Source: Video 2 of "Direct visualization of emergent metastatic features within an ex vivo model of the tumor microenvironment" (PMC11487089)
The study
The authors built the 3MIC, a culture chamber open to fresh medium on one side only. A layer of "consumer" cells on its ceiling uses up oxygen and nutrients, so small 3D tumor spheroids embedded in extracellular matrix below experience different conditions depending on their distance from the opening. They study how these conditions affect tumor cell behavior.

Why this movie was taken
To look at cell proliferation separately from cell movement when comparing spheroids. Lung KP cells (mouse lung adenocarcinoma, KRAS G12D, TP53 loss) stably express the FastFUCCI cell cycle reporter: mKO2-CDT1 marks G1 and mAG-GMNN marks the other phases. The colors are not defined in the caption; magenta is presumably mKO2-CDT1 and green mAG-GMNN. Left panel, labeled "Well-nurtured": spheroid in a well-nourished region. Right panel, labeled "Ischemia": spheroid in an ischemic region. Live spinning disk confocal imaging, 10x objective. The printed clock runs from 00:00 to 46:00, presumably hours:minutes. Frame interval for this movie and scale are not given.

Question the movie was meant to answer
How does the cell cycle state of cells in the spheroids behave over time in the two regions?

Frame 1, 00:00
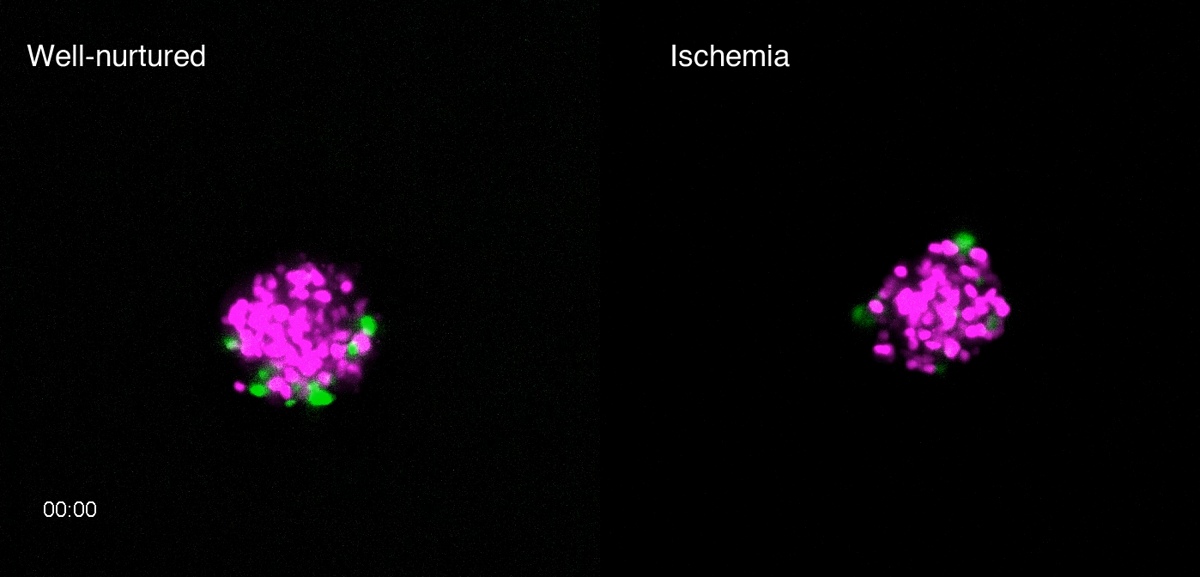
Each spheroid is a compact ball of KRAS/TP53-mutant lung adenocarcinoma cells whose nuclei report their cell cycle phase. In FUCCI reporters generally, the CDT1 fragment builds up in G1 and is destroyed as S phase begins, whereas the geminin fragment builds up through S, G2 and M and is destroyed by APC/C around mitotic exit; nuclei carrying both are usually crossing G1/S. I am assuming the usual reporter assignment, since the caption does not define it. Consumer cells deplete oxygen and nutrients away from the chamber's opening, so the experiment asks whether cells keep entering S phase in each region, separately from whether they move.

At the start, most labelled cells in both spheroids are in G1, or in a quiescent G0-like state, which CDT1 cannot distinguish from G1. A handful of geminin-positive cells sit at the rim of the well-nurtured spheroid, some beside nuclei with mixed signal that may be entering S phase, although overlap in depth could also mix the signals. The ischemic spheroid has only a few, dimmer geminin-positive cells, also at its edge. Cells at the rim probably have better access to nutrients, matrix or space to grow, but one time point cannot show whether the G1 cells are arrested or merely waiting.

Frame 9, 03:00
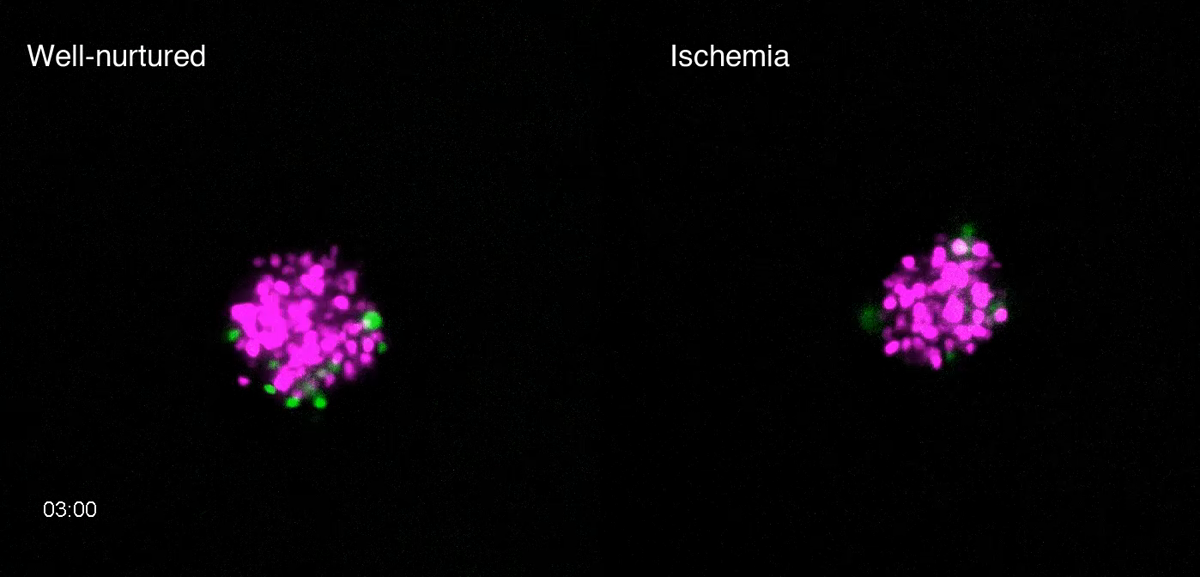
Both spheroids remain mostly in G1 or G0, with cycling still confined to a few cells near the edge, and the well-nurtured spheroid loses about 40% of its geminin signal by 03:00. Three hours is short compared with a typical mammalian S/G2 phase, so only a few cells should reach mitotic exit. The geminin-positive cell on one flank persists throughout, consistent with continued S/G2. The largest geminin-positive patch on the lower rim shrinks to a small spot between 01:00 and 02:00, and another beside it shrinks too. APC/C may have degraded geminin there as cells left mitosis, but I see no clear division, and cells shifting out of the focal plane would look similar.

In the ischemic spheroid, one nucleus at the upper rim shows both reporters by 02:00 and still does at 03:00, as the geminin-positive cell beside it dims. It may be a cell crossing G1/S, which would mean ischemia has not blocked S-phase entry in every cell; overlap with that neighbour is the alternative. A lasting difference between the regions cannot yet be judged.

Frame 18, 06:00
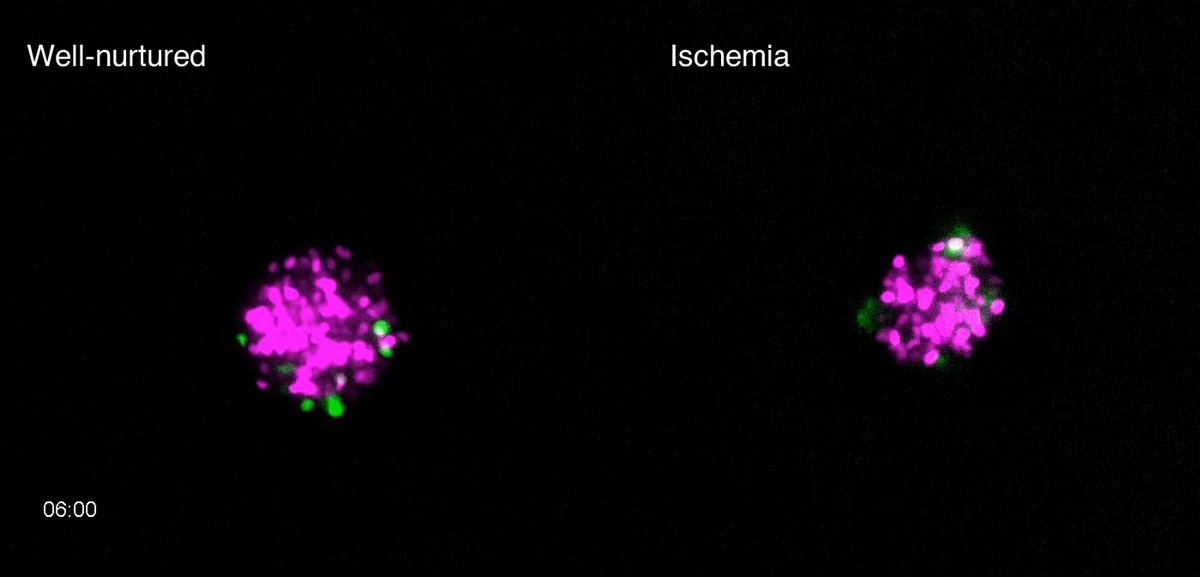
Most cells in both spheroids stay in G1 or G0, while a few rim cells remain in S/G2/M. In the well-nurtured spheroid, geminin-positive cells persist on both flanks. At the lower rim, one geminin signal becomes larger and brighter by 04:00 and stays so through 06:00, while a smaller neighbour is gone by 06:00. The gain could be geminin accumulating as a cell progresses through S/G2, but such a quick change may also be a cell moving into focus. That weakens my earlier suggestion of mitotic exit here, since cells evidently shift in and out of view.

In the ischemic spheroid, the double-positive nucleus at the upper rim has strengthened in geminin each hour without losing CDT1. That supports a cell entering S phase. Four hours of overlap may mean slow CDT1 clearance or a stalled transition, although a geminin-positive cell above or below it remains possible. No division is clear in either spheroid.

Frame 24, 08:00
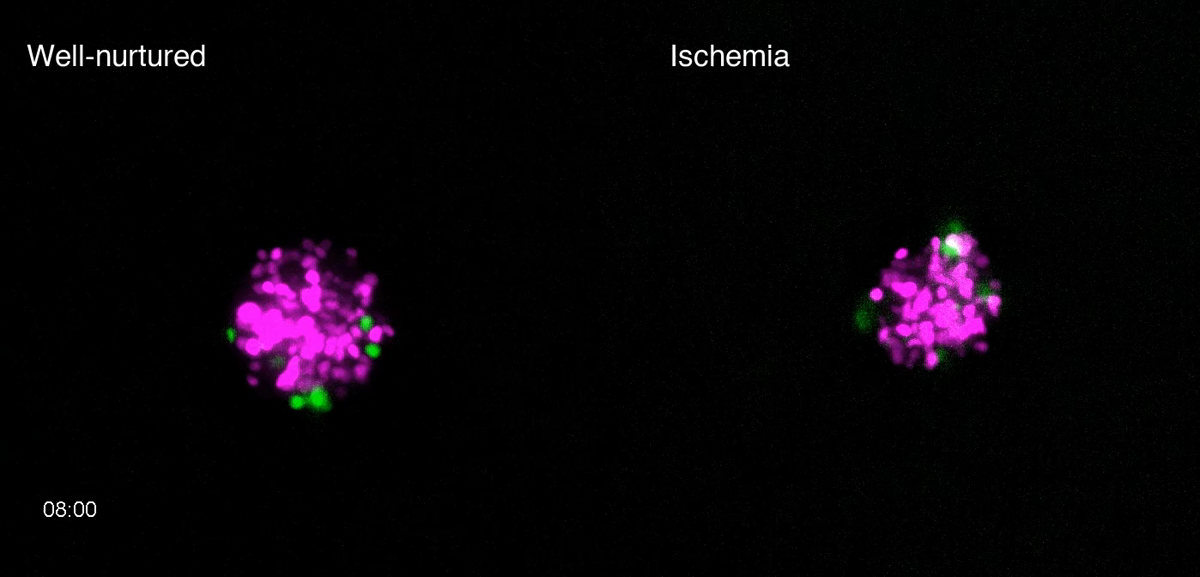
Cycling cells at the rim of the well-nurtured spheroid remain in S/G2/M, and G1 or G0 still dominates in both spheroids. On one flank, the upper geminin-positive nucleus had a mixed core at 06:00, which persists at 07:00 but is gone by 08:00, leaving geminin alone. CDT1 destruction after S-phase entry would do this. However, the geminin-positive nucleus below it also separates from an overlapping G1 neighbour, so cells sliding apart could explain both changes. At the lower rim, two geminin-positive cells stay bright and draw close together, with no sign of division. A mixed nucleus just inside that rim is lost by 07:00, perhaps by leaving the focal plane.

In the ischemic spheroid, the upper-rim nucleus still carries both reporters, about six hours after it first appeared. That is long for a normal G1/S overlap, so a stalled transition or two superimposed cells now seems likelier than simple S-phase entry. The other geminin signals there stay dim and largely unchanged.

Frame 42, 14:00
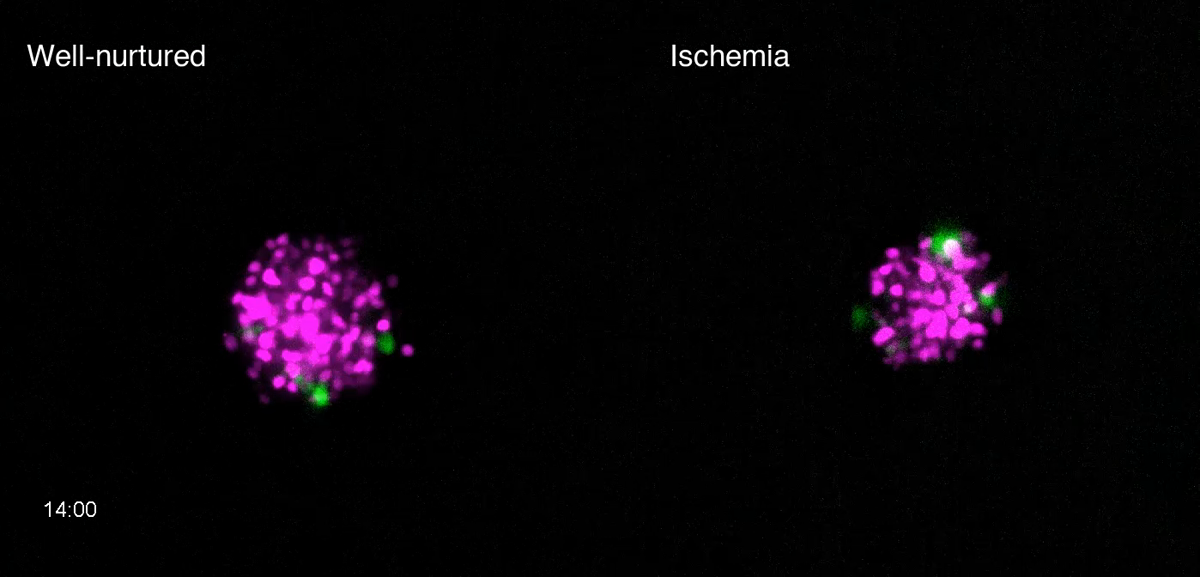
Few cells in either spheroid are in S/G2/M, and the well-nurtured one has dropped to about a third of its starting geminin signal. At its lower rim, two geminin-positive cells become one by 10:00. On one flank, a geminin-positive cell fades from 12:00, while its larger neighbour dims but broadens, as a cell sinking out of focus would. The long-lived cell opposite drifts inward and is lost by 14:00. After many hours in S/G2, geminin destruction at mitotic exit is plausible, but I see no paired daughters, so loss of focus remains possible. Another flank nucleus looks partly double-positive at 10:00-11:00, then separates into geminin-only and G1 neighbours by 12:00, showing that overlap can mimic G1/S. Beside it, a G1 or G0 cell moves clear of the rim, so movement does not require S/G2.

The ischemic spheroid now carries more geminin signal than the well-nurtured one, most of it at the upper rim. There one nucleus keeps both reporters, now for about 12 hours, which favours superimposed cells or a stalled transition. Geminin strengthens in a cell on one flank from 11:00, possibly S-phase progression. So far, ischemia shows no loss of cycling relative to the well-nurtured spheroid.

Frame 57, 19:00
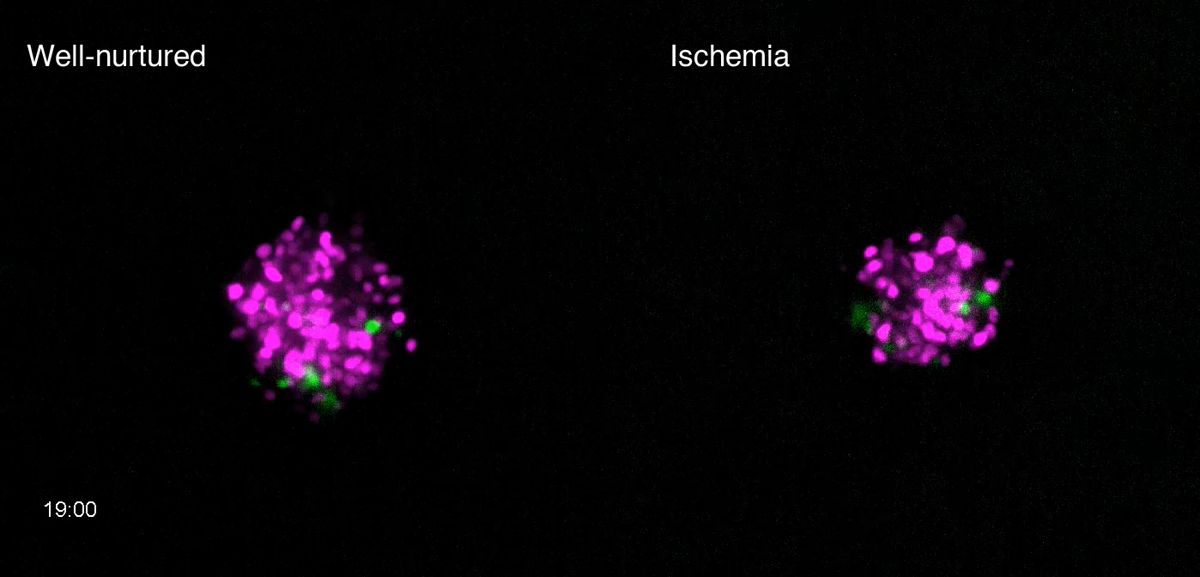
The well-nurtured spheroid's geminin signal reaches its lowest point at 17:00 and then recovers, as cells appear to enter S phase, although G1 or G0 still dominates. On one flank, a nucleus with mixed signal at 14:00-15:00 is mostly geminin-positive by 16:00 and bright by 19:00, as expected if CDT1 is destroyed while geminin accumulates. The older geminin-positive cell beside it fades over 15:00-17:00, by mitotic exit or loss of focus; I see no daughters. At the lower rim, the bright cell dims, but additional geminin-positive cells appear by 19:00. The spheroid's edge also loosens slightly, with G1 or G0 cells among those spreading outward.

The ischemic spheroid's geminin signal halves, because the upper-rim nucleus loses geminin by 18:00 as its neighbour fades, yet CDT1 remains. This argues against completed S-phase entry and favours my earlier alternative of superimposed cells. Just inside one flank, a small mixed nucleus becomes mainly geminin-positive by 18:00-19:00, so some cells there may still cross G1/S despite ischemia.

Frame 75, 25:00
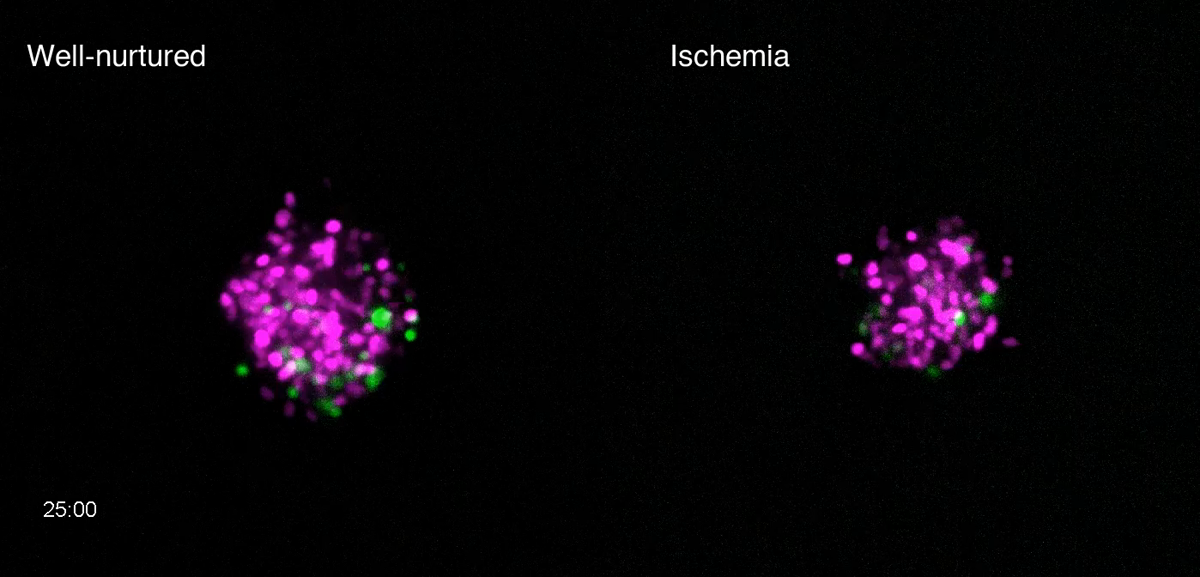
More cells in the well-nurtured spheroid are now crossing G1/S, and one gives the clearest case so far. A G1 cell sitting clear of the flank loses CDT1 gradually: it is dimmer at 20:00, holds faint amounts of both reporters at 21:00, and is geminin-only from 22:00, brightening about fourfold by 25:00. A second small geminin-positive nucleus rises beside it but stays distinct, so overlap is unlikely. CDT1 was probably destroyed as S phase began, showing that at least some G1 cells were not permanently arrested. The brighter geminin-positive nucleus nearby enlarges and intensifies, consistent with S/G2 growth, while further geminin-positive and mixed nuclei appear along the lower rim.

In the ischemic spheroid, the geminin patch on one flank fades, two cells opposite persist, and a small signal appears at the lower rim from about 22:00. Cycling therefore continues but lacks the well-nurtured spheroid's gain, so a difference now begins to emerge, with only one spheroid per condition. G1 or G0 cells extend beyond both edges, one abruptly by 25:00 in ischemia, again suggesting movement without S-phase entry.

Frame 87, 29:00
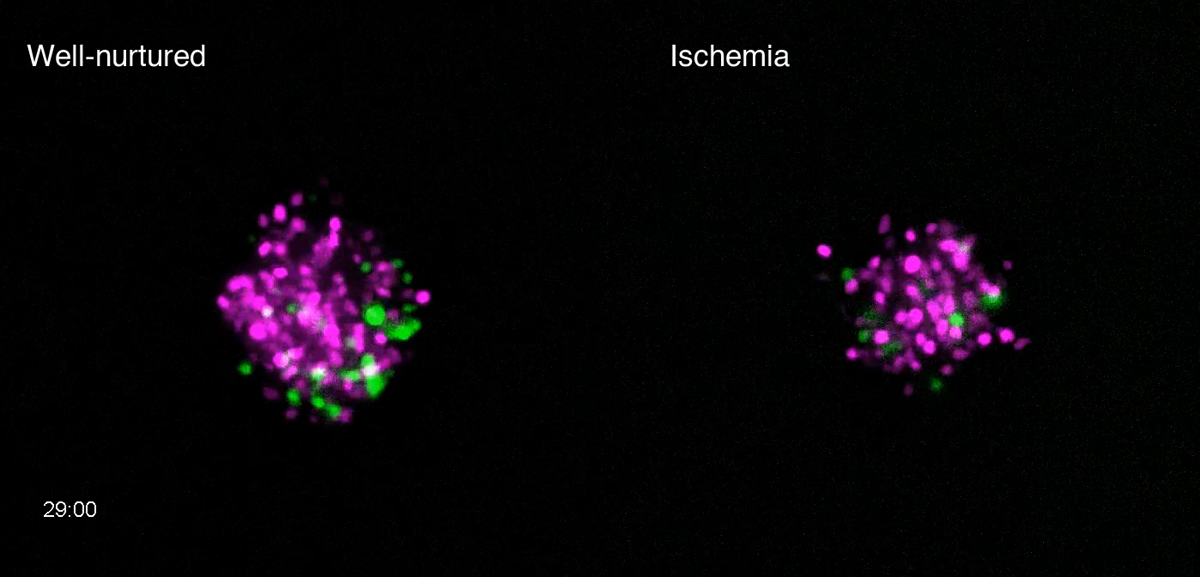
More cells in the well-nurtured spheroid are in S/G2/M, and the gain concentrates along one flank and the lower rim. Beside the large geminin-positive nucleus, geminin rises from a faint patch at 27:00 to a bright cluster by 29:00, joining the cell that lost CDT1 earlier. Along the upper flank, several nuclei already carry faint geminin by 26:00 and brighten by 29:00, as expected for S-phase progression; they look mixed at 27:00-28:00 mainly where they meet G1 neighbours, so overlap explains at least part of that. Local access to nutrients or space probably favours this side. The large nucleus has now held geminin for over 12 hours without visible division, so the gain reflects cell cycle entry rather than observed proliferation. An outer G1 cell loses its mixed core by 28:00 as it moves away from its neighbour, so overlap is the likelier cause.

In the ischemic spheroid, geminin persists on one flank and at the lower rim, and an edge cell opposite, with almost no CDT1, brightens steadily from 26:00. Entry there is thus probably continuing, though in fewer cells. Its outermost G1 or G0 cell keeps moving outward, strengthening the case for movement without S-phase entry.

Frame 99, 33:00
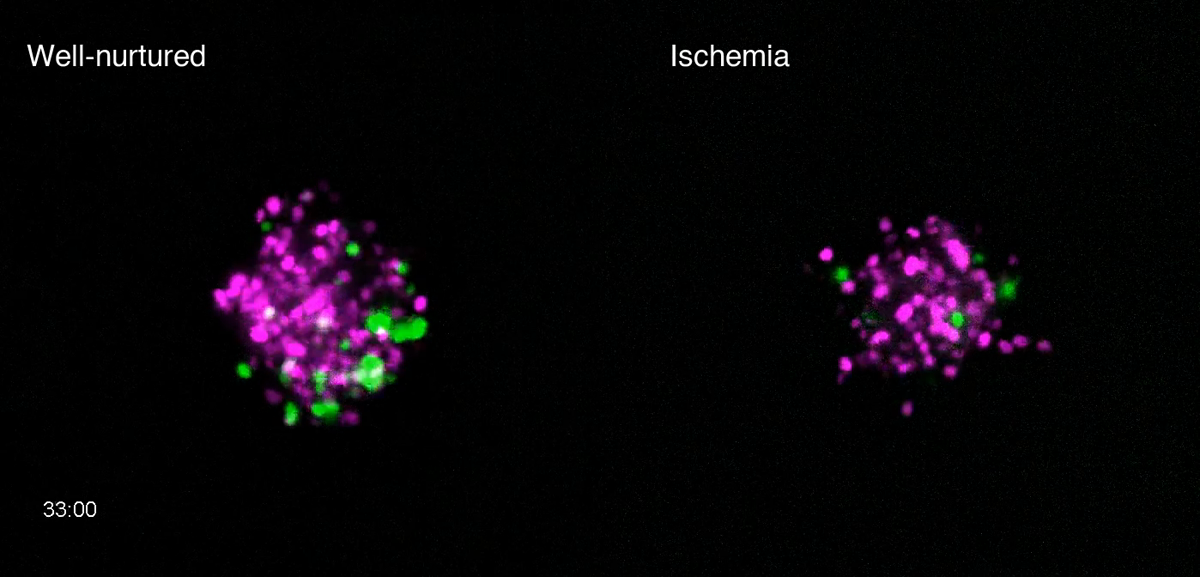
The well-nurtured spheroid keeps adding rim cells to S/G2/M, now on more than one side. Just outside the upper edge, a cell that carries only faint geminin at 30:00 is bright by 32:00, as in early S phase; its mixed look at 31:00 is brief and probably a passing G1 neighbour. Another geminin-positive cell moves along the opposite upper side, brightening by 33:00. A G1 nucleus at the lower rim turns mixed from 31:00 and mostly geminin-positive by 33:00, as at G1/S, although a geminin-positive neighbour may overlap it. The large flank nucleus still holds geminin after about 17 hours. With no division visible, prolonged S/G2, or several superimposed cells, now seems likelier than normal progression.

In ischemia, geminin dims at the lower rim from 31:00 and is lost by 33:00, leaving four distinct S/G2/M cells, so the difference between regions widens. One is a small upper-rim nucleus that looks mixed until 32:00, then slides clear of a dense G1 cluster as geminin-only with unchanged brightness, which favours overlap over new S-phase entry. G1 or G0 cells spread farther from two edges, and a larger geminin-positive cell also shifts outward, so movement there is not restricted to one cell cycle phase.

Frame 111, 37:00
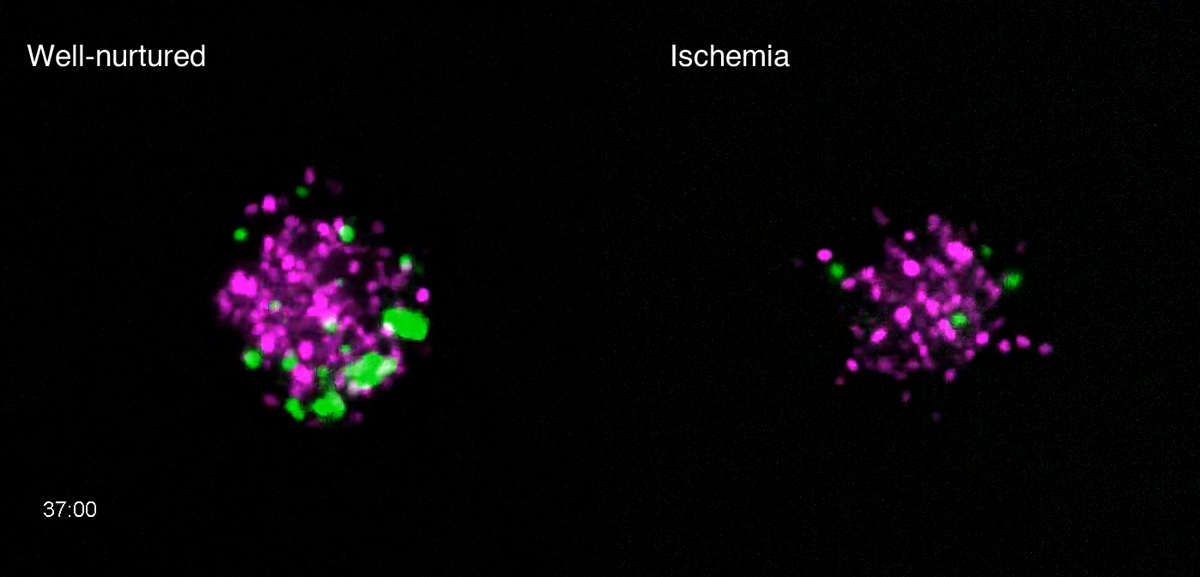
The well-nurtured spheroid still gains S/G2/M signal at its rim. A nucleus just clear of its upper edge was already faintly geminin-only before 32:00, looks mixed at 33:00-34:00 as a G1 neighbour crosses it, and brightens once that neighbour has moved away by 35:00. Overlap therefore explains the mixed signal, while the rising geminin suggests advance through S phase. The lower-rim nucleus that had turned mixed becomes almost geminin-only by 34:00, supporting S-phase entry. Two upper-rim geminin-positive cells turn mixed at 36:00, one as it meets a G1 neighbour, so overlap is likely.

On the flank, two geminin-positive bodies merge by 34:00 into a mass several nuclei wide. This is probably cells crowding together, so my 17-hour S/G2 estimate for one large nucleus was probably wrong: it may span several cells. No division is visible.

The ischemic spheroid keeps the same four S/G2/M cells and shows no clear new entry, so the gap widens. Its outlying G1 or G0 cells stay dispersed, and an elongated one emerges at the upper edge by 35:00, fitting movement without S-phase entry.

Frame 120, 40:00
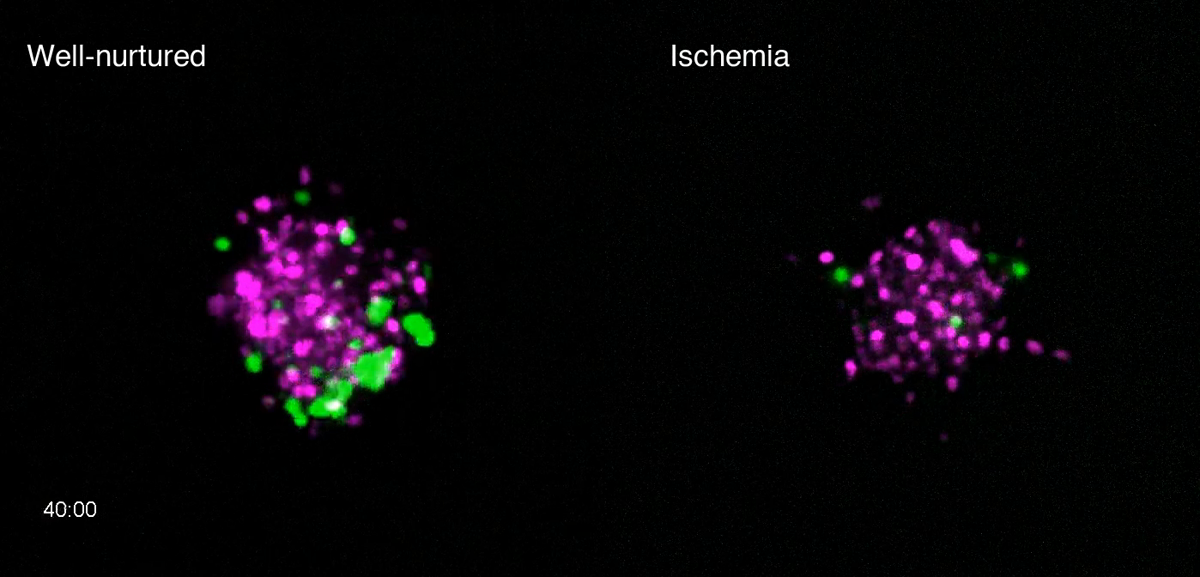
Along the lower rim of the well-nurtured spheroid, S/G2/M cells now form a nearly continuous band, as geminin-positive cells fill the gap between two clusters by 38:00-40:00. S-phase entry, crowding or cells rising into focus could each contribute.

The flank mass breaks into three geminin-positive bodies by 39:00, two of which meet again by 40:00. APC/C normally destroys geminin around mitotic exit, so newborn daughters should dim. These bodies stay bright, so separation of already distinct cells is likelier than division, supporting my correction that several cells made up the mass. The isolated cell above the upper edge keeps gaining geminin, as expected of a cell advancing through S phase. Another geminin-positive cell moves outward, so S/G2/M cells also disperse here.

The ischemic spheroid shows no clear new entry. Its inner cell still holds nearly all its geminin at 40:00 but looks mixed from 39:00 as a G1 neighbour overlaps it, while the small geminin-positive nucleus off the upper rim begins to dim. G1 or G0 cells continue outward in a file from one flank, so movement persists despite scarce cycling.

